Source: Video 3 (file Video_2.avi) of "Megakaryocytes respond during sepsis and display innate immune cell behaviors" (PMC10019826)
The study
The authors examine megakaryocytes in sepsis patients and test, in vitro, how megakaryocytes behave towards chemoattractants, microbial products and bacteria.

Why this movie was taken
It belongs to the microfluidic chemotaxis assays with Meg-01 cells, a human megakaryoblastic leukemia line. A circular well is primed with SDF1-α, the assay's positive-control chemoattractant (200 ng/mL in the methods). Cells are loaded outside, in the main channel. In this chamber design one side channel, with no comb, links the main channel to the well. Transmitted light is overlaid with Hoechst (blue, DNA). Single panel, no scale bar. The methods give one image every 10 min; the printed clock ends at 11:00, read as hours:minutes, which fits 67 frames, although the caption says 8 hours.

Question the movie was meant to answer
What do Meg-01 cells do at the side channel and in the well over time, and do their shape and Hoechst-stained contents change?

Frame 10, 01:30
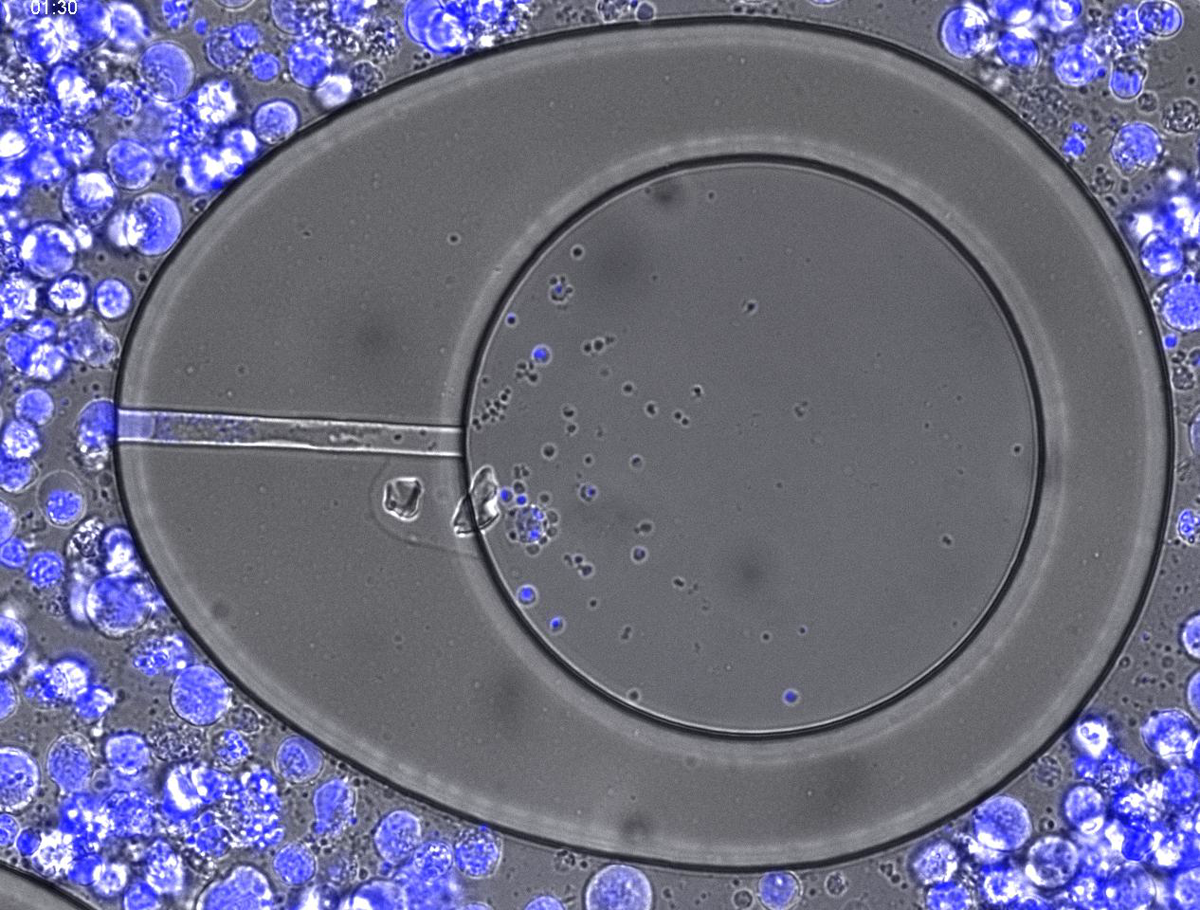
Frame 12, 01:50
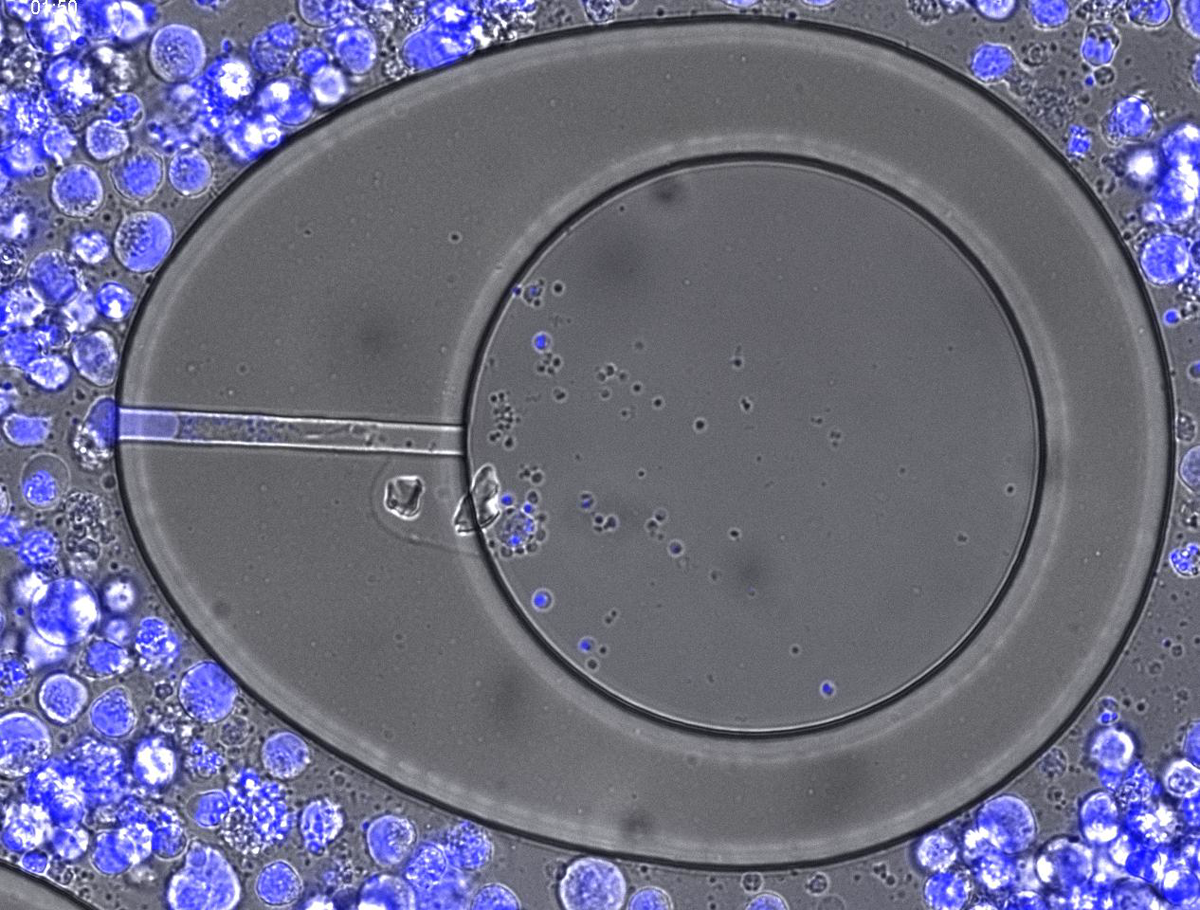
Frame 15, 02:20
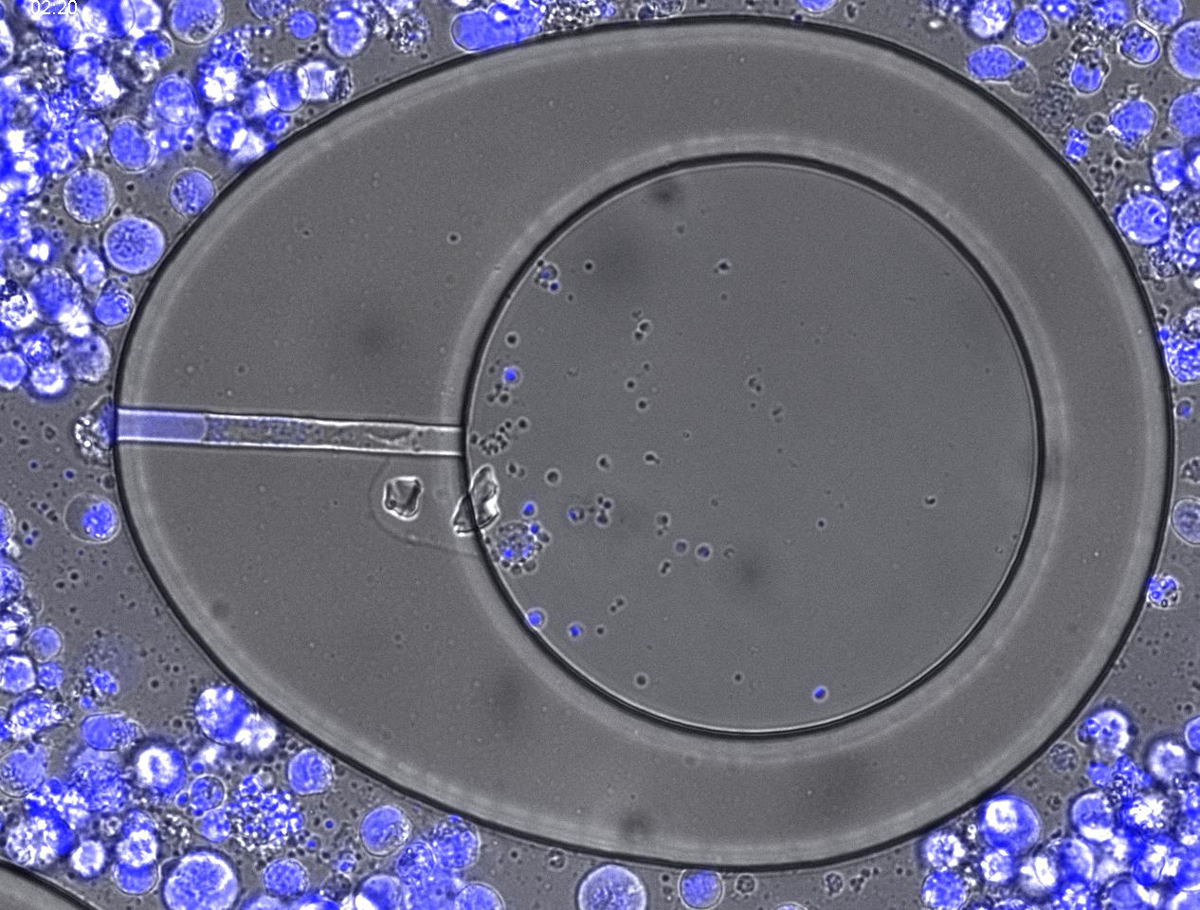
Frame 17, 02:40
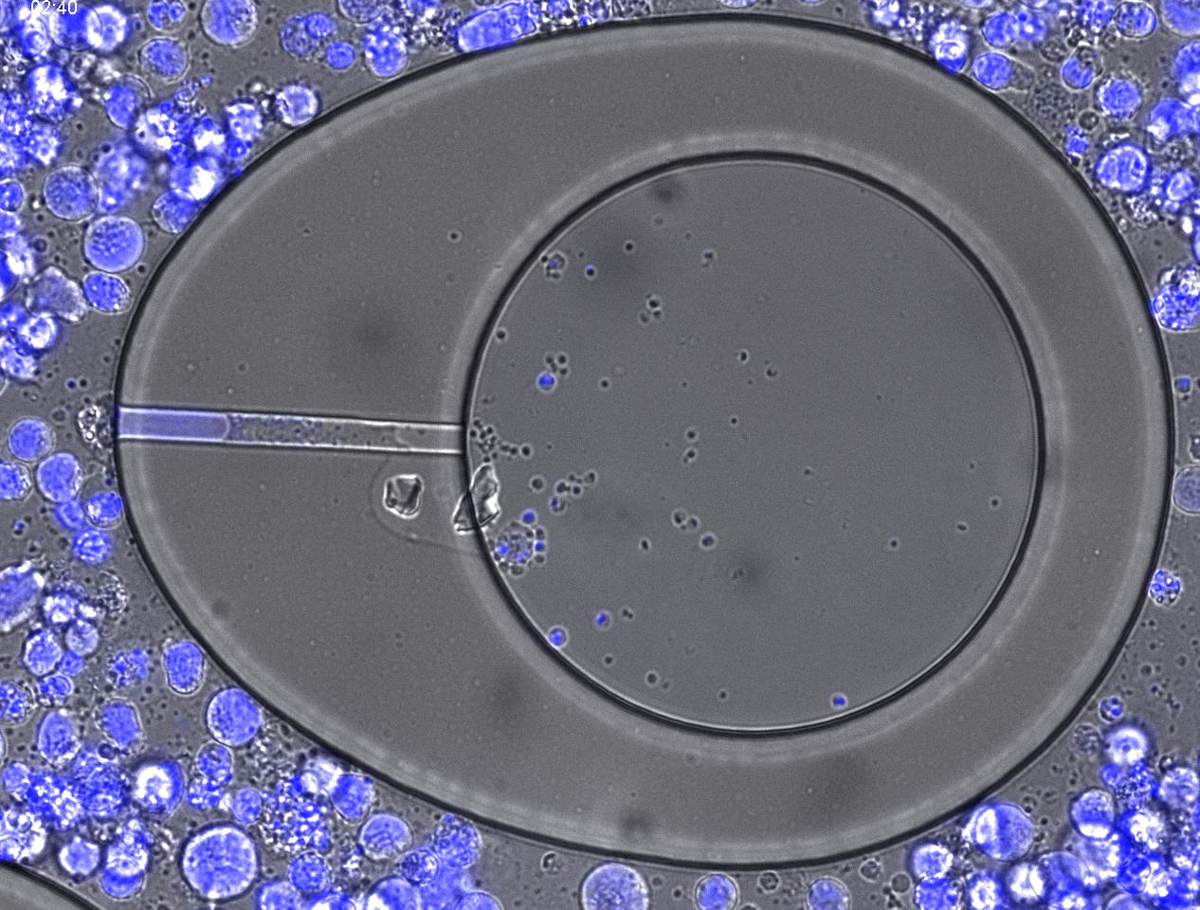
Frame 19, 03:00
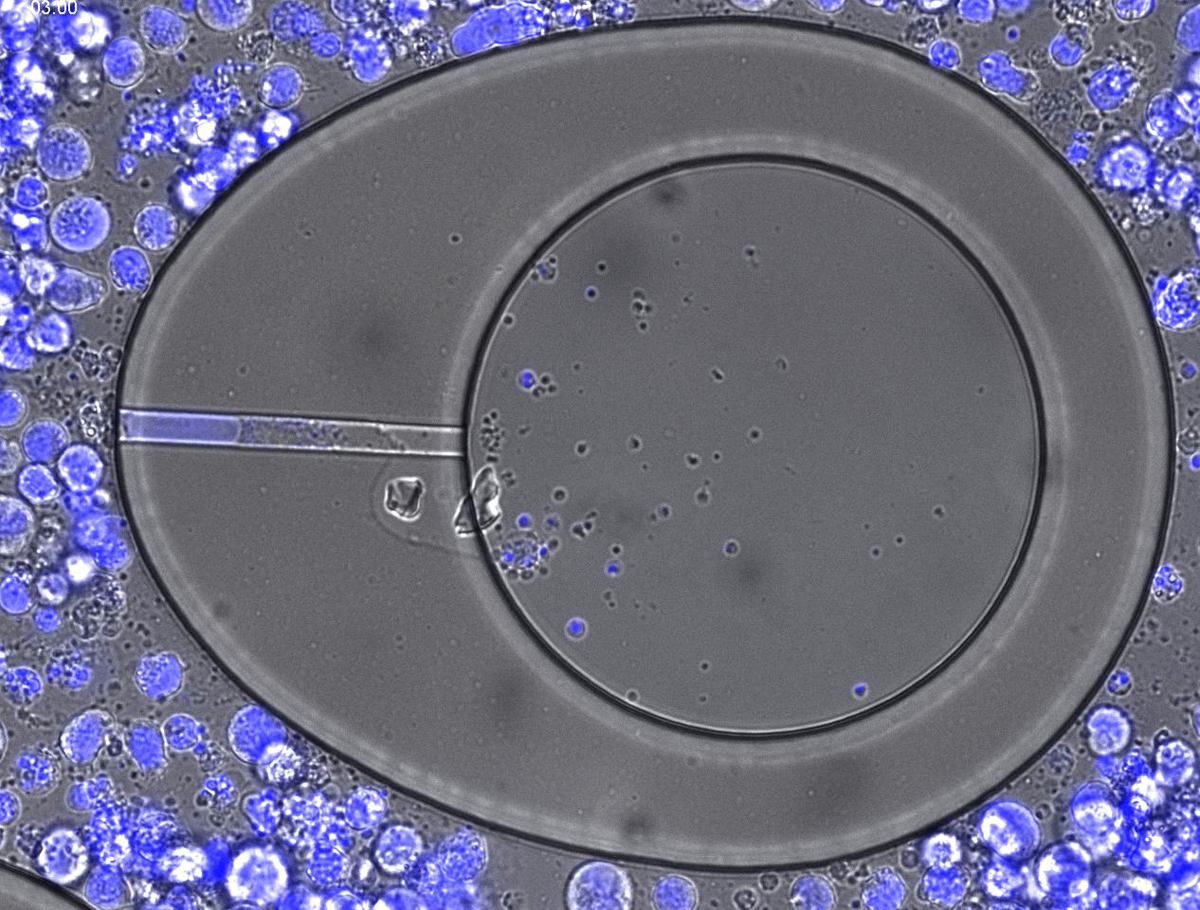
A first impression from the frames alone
Rival reading: the 'nucleus' may be a whole second cell following the cytoplasm of another, possibly broken, cell. Seen: the cylinder has sharply rounded front and rear edges and even stain, and many whole cells outside are Hoechst-filled nearly to their edge. The material ahead holds discrete Hoechst-positive granules, like the vesicle clusters outside. Inference from rough contact-sheet sizes, assuming a channel about as deep as it is wide: the cylinder's volume matches or exceeds a typical whole cell outside, and the entire passage content approaches the volume of the very large cell. So either an exceptionally large, probably polyploid cell entered, or two bodies are in series. The ruffling and retracting front favours one living cell but does not settle it. This choice controls every conclusion about nuclear lag, coupling and DNA granules.

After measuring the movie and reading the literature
Channel contents look like one giant cell
The smooth blue block creeping through the channel is most likely the nucleus of one very large cell rather than a second cell, because granular cytoplasm lies both ahead of and behind it, as in two smaller single cells in comparison movies, but no membrane stain exists to prove it.

The tests that would decide this, a membrane dye, a lamin label or a confocal section at the cap, do not exist here, so one continuous membrane is untested. What follows is one event (n = 1), judged against single cells in five other movies.

Seen. A granular, ruffling lobe is already in the channel at frame 1, and a rounded blue body at the mouth shrinks as its contents go in. From frame 9 a smooth Hoechst cylinder with a convex cap follows. It stays about 115-125 px long, about 40 µm if the well is 200 µm wide. Stained granules lie ahead. So the first reader's description is mostly right, but the rear is flatter than stated and the stain peaks centrally. Missed was a weakly stained granular compartment BEHIND the cylinder, about 50 px long in frames 36-52. The cylinder is about 0.38 of the whole body.

Comparison. In Video_6.avi, same device earlier, one of one cell enters with an unstained lobe, shows a blue block with grey material on both sides, and comes out as one round cell; blue is 0.39 of its length at frame 11. In Video_1.avi one of one cell is also unstained at both ends, at 0.40-0.48 in frames 37-39, though frames 35-36 read 0.85 and 0.67. Video_4.avi shows one cell with unstained body mainly behind, and its automatic measurement failed. In Video_3.avi and Video_5.avi, four of four cells have ruffles ahead of a rounded body edge, so such an edge need not mark a second cell, but there the capped block may be the whole cell body rather than its nucleus.

Inference. A whole-cell cylinder would need three bodies in series, two of them almost without nuclei. One large cell needs one. I put it at about 88%, against 6% for a whole second cell.

Against. At the published 10.5 µm height the body equals a 27 µm sphere, larger than any free cell in my incomplete count (24.8 µm), although the paper mentions cells up to 75 µm. The cylinder alone matches a typical whole cell. Step-by-step motion of the parts did not correlate (-0.20, -0.21), with tracking slips, although the kymograph keeps their spacing. The volume budget did not close. High integrated blue suits polyploidy but is an overlay value.

The source caption already calls this one large cell with a nucleus and nearby Hoechst-positive granules; Figure 3 does not show it. Nearest outside work opened is PMC10329040, where megakaryocytes under flow do lose nuclei. Nothing new in biology is left: this is a check that makes the two-cell worry unlikely.

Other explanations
A. Whole second cell behind another cell's cytoplasm (first reader's rival), about 6%. For: cylinder size fits a whole cell; sharp cap; abutting bodies could move together; capped whole-cell bodies exist in Video_3 and Video_5. Against: trailing granular material; no nucleus seen in the leading body; fraction like the Video_6 control; the cylinder lacks the unstained end margins seen in the Video_1 cell. No membrane test.
B. Nucleus separated, or nearly so, from its cytoplasm, about 3%. For: reported in flow-driven mouse megakaryocytes (PMC10329040). Against: all parts advance over the same hours; not tested by membrane label.
C. Front plus cylinder one cell, trailing part debris or a follower, about 3%. For: a vesicle cluster stays outside the mouth throughout. Against: tail texture stays behind the cylinder for hours. The cylinder would still be a nucleus.
D. Display or focus artefact for the main structure: not supported; caps, granules and tail show in transmitted light.

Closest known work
Nearest: PMC10019826 (source, opened, passages): already calls this one large cell with a nucleus. What is left: only the check itself (tail compartment, nucleus fraction, control cell), no new biology.
PMC10329040 (opened, passages): mouse megakaryocytes passed repeatedly through lung vessels polarize and lose nuclei, some naked nuclei over 20 µm. Same: large nucleus and cytoplasm squeezed. Differs: flow-driven, primary cells, actual separation.
PMC6563141 (opened, passages): nuclei elongate in narrow PDMS channels, by cell type. Same: confined nuclei; differs: other cells, no two-cell question.
PMC12307229 (abstract in search only): leukocytes in dense surroundings put the nucleus behind organelles. PMC6510777 (abstract in search only): T cells packed in channels.

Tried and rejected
First crop missed the channel. Step registration of rear, cap and granules: correlations -0.20 and -0.21, tracks slipped; not used for the claim, and reported against it. Automatic size of the emerged control cell merged with debris (24 µm against about 16 µm by eye). Volume budget of the body at the mouth could not be closed: unknown height, overlapping cells. Automatic blue-to-body fraction: usable for Video_6 and Video_1 frames 37-39; Video_1 frames 35-36 gave 0.85 and 0.67, and Video_4 failed because its background frames contain the cell. Hough under-counts large cells. The fall of blue ahead of the cap (about 1,350 to 749 units) was not pursued.

